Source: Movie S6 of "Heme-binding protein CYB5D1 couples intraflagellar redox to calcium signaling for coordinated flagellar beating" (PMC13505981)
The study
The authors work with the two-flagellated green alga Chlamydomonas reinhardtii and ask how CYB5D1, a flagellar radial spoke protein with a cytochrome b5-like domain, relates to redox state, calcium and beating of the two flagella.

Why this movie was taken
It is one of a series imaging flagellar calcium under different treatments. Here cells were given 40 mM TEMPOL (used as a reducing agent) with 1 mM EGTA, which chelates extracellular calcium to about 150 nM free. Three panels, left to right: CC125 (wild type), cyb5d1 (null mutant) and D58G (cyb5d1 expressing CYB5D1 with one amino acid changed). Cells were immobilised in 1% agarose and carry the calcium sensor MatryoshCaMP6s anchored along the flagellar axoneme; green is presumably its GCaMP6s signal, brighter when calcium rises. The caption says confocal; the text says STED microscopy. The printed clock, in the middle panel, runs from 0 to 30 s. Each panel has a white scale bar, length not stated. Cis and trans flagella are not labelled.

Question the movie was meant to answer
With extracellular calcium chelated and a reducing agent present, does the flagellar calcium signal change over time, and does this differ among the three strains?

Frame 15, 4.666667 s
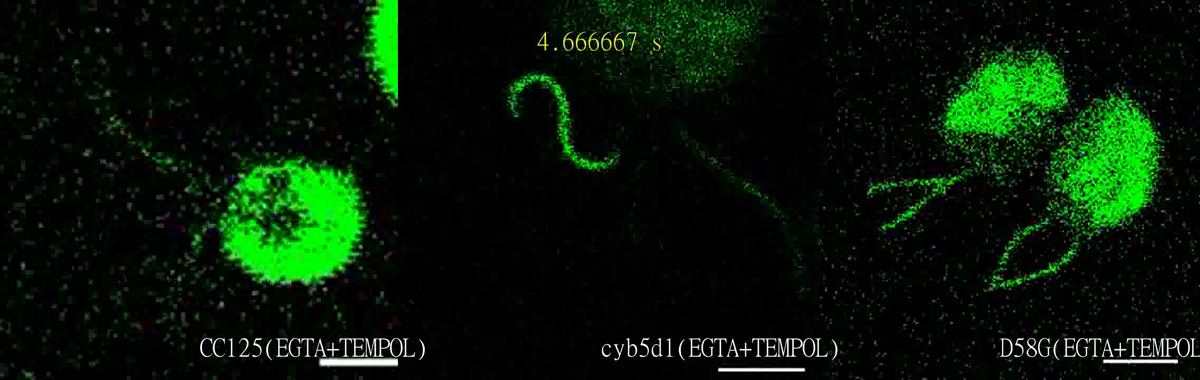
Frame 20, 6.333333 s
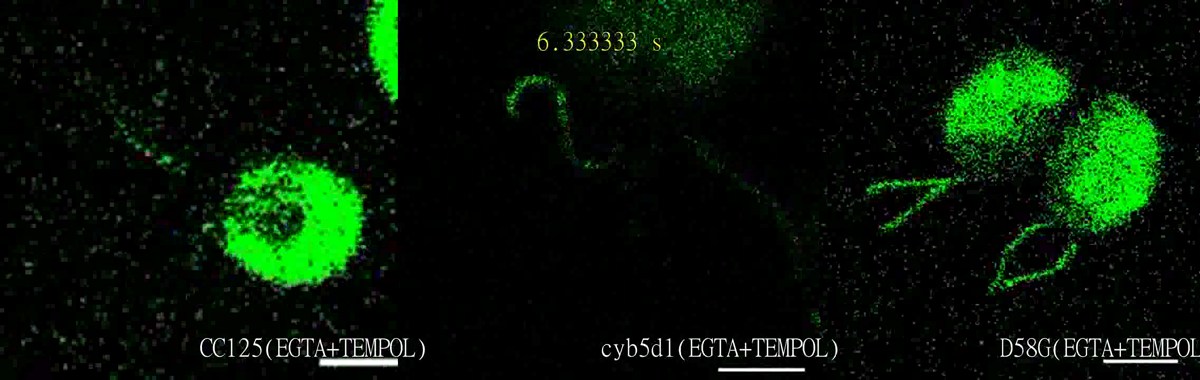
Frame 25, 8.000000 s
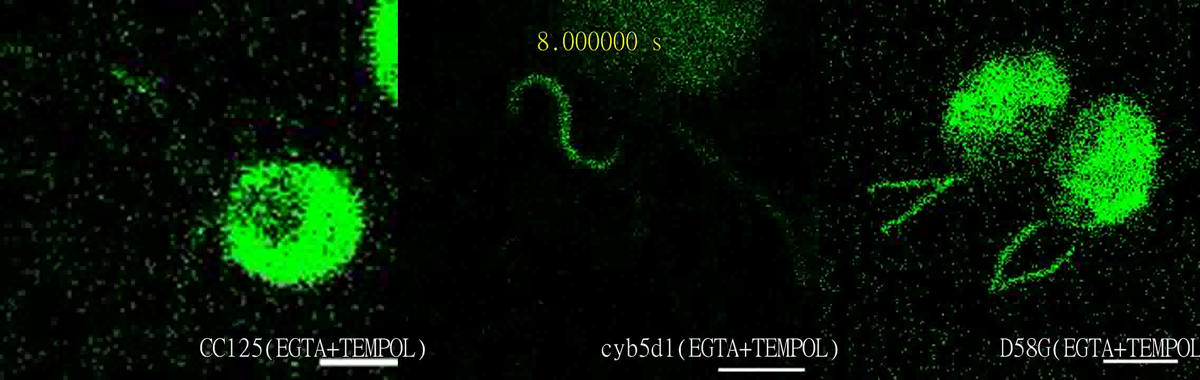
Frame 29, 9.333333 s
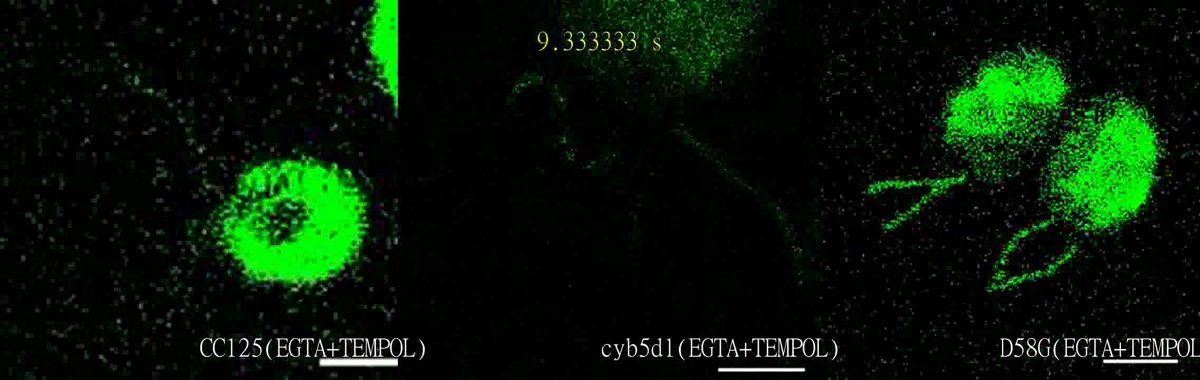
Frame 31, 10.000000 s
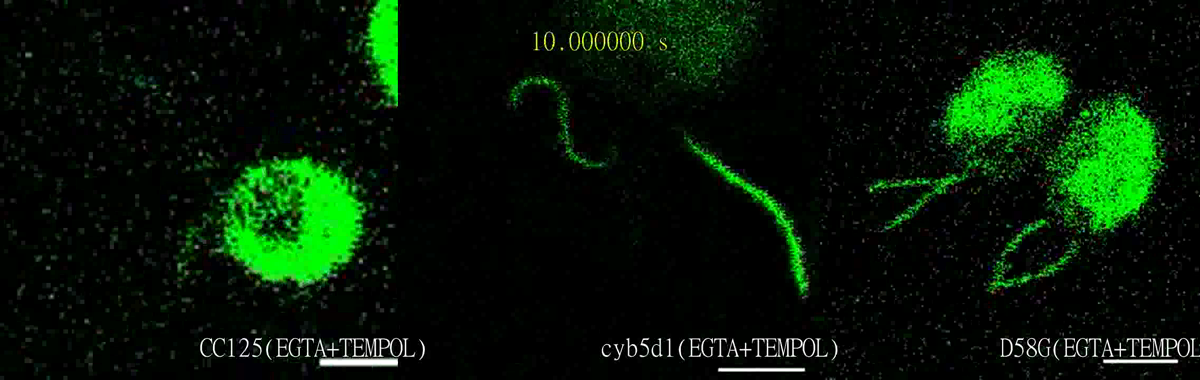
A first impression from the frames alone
The null mutant keeps flashing apparent flagellar calcium in EGTA plus TEMPOL while the other strains show no visible flash. Seen: the cyb5d1 flagella repeatedly go from near background to several-fold brighter within one or two frames, then fade over about a second with the axoneme mostly in place. D58G flagella are traceable and steady, and wild-type flagella show no flash before both recordings freeze at about 20 s. Established: EGTA should shrink the inward calcium gradient. Inference: loss of CYB5D1 may leave entry or release triggered at very low external calcium, so the protein may normally restrain flagellar calcium excitability. D58G lacks the flashing, so in this one panel it does not resemble the null. Few cells, different gains and a mobile, faint wild-type flagellum limit the comparison.

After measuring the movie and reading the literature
Mutant alga's flagella flash calcium despite calcium chelation
With outside calcium mopped up and a reducing drug present, both flagella of an alga lacking the protein CYB5D1 still flash again and again with calcium-sensor light while a point-mutant strain shows no such flash, and the paper itself already plots and counts this.

One part of the claim is weaker than it looked. In Movie S6 only 1 of 2 wild-type flagella can be called flash-free: tracing finds no peak in it, yet recovers 4-7 of about 7 added mutant-like flashes. The other gives six single-frame peaks that look like movement but cannot be cleared. Wild-type cells in the other two EGTA movies show no event in 4 of 4 flagella, but untreated wild type in S1 is silent too, so it is a weak control.

The mutant half holds. In the single cyb5d1 cell of S6, 2 of 2 flagella flash: 13 peaks in one and 4 in the other over 91 frames, up to about eleven-fold, with sharp rise and sub-second decay. The flagella keep their shape during a flash, fire almost independently, and the cell body stays steady. Counts barely depend on threshold. Across the three EGTA movies cyb5d1 flashes in 6 of 6 flagella of 3 cells (30 events), and D58G gives 0 in 6 regions of 4 cells. D58G still fluctuates by about 7% above pixel noise, has a much brighter baseline, and could hide spikes if its calcium were steadily high; it does flash in S1 and S4 without EGTA.

The source paper reports this. Its text says that with EGTA plus either redox drug wild type does not fluctuate, the null keeps spiking and D58G fluctuates weakly. SI Fig. S10 shows kymographs, traces and counts from more than 11 cells per strain; panel E looks like this same cell. The nearest outside paper, PMC9891718, had shown that normal flagellar spikes vanish in 1 mM EGTA.

Interpretation: seen is persistent flashing in the null; that it is calcium is inferred from the sensor's calibration (Fig. S9), without the orange reference. Why it persists, by residual entry or stored calcium, is untested, as is any restraining role, which needs rescue, stronger chelation and channel mutants.

Two cautions. The printed clock implies 3 frames per second but Methods give 5.22, and peaks match Fig. S10E only at the faster rate (inference). And the text says D58G spikes persisted in Movie S2, where the one cell shown has none at the main threshold, which a low-rate cell could explain.

Verdict: real in the null, repeated in 3 of 3 EGTA movies, already in the source paper.

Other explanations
(1) Focus or movement: about 3% for cyb5d1 in S6. Against: the straight flagellum keeps its shape through about 11x flashes (3 of 3 large events). It does explain wild-type flagellum B's single-frame peaks best.
(2) Gain or laser flicker: under 1%; cell body steady, flagella independent.
(3) D58G difference from display scale or sensor state: about 10%. Its baseline reads about 95 gray against 10 in cyb5d1, and strains may have different gains. Pixels are not saturated, and D58G flashes in S4, where its settings may differ. Fig. S9E shows the sensor flattening above about 1 micromolar, so steadily high calcium could hide spikes.
(4) Residual calcium entry at about 150 nM rather than an internal store: I cannot separate them, roughly even. The paper favours intraflagellar stores; no measurement here tests it.
(5) This cell poorly exposed to EGTA: under 10%, given 3 of 3 EGTA movies and Fig. S10G.
(6) D58G silence by chance: for D58G alone, quite possible. At about 0.05 Hz (Fig. S10G, by eye) about half or more of single flagella would show no event in 12 s (inference).

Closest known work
PMC13505981 (opened; source paper): the same finding in the same condition, plotted and counted; nothing of the main claim is left as new.
PMC9891718 (opened passages), nearest outside paper: DRC4-GCaMP fluctuations in Chlamydomonas flagella vanish in 1 mM EGTA (about 150 nM free). Same chelation and similar sensor; no cyb5d1 and no redox drug.
PMC3555763 (opened): each flagellum makes calcium elevations independently; no EGTA or mutant.
PMC3679542 (opened passages): chelation lowers pausing of intraflagellar transport; not spikes in mutants.

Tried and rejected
Fixed-mask signal for moving wild-type flagella: false peaks and a late jump from movement and freezing, replaced by path tracing with image-level injection. My first report judged wild-type flagellum B by mask only; tracing leaves it undecided, so the observation is now 'partly confirmed'. The authors' 3x-median rule on 61 frames undercounts crowded spikes (2 rather than 7). Flash direction: the distal-first look at frame 53 could come from row scanning, so no claim is made. The S3 wild-type oscillation (10 peaks in one flagellum) comes with visible movement and was not pursued.

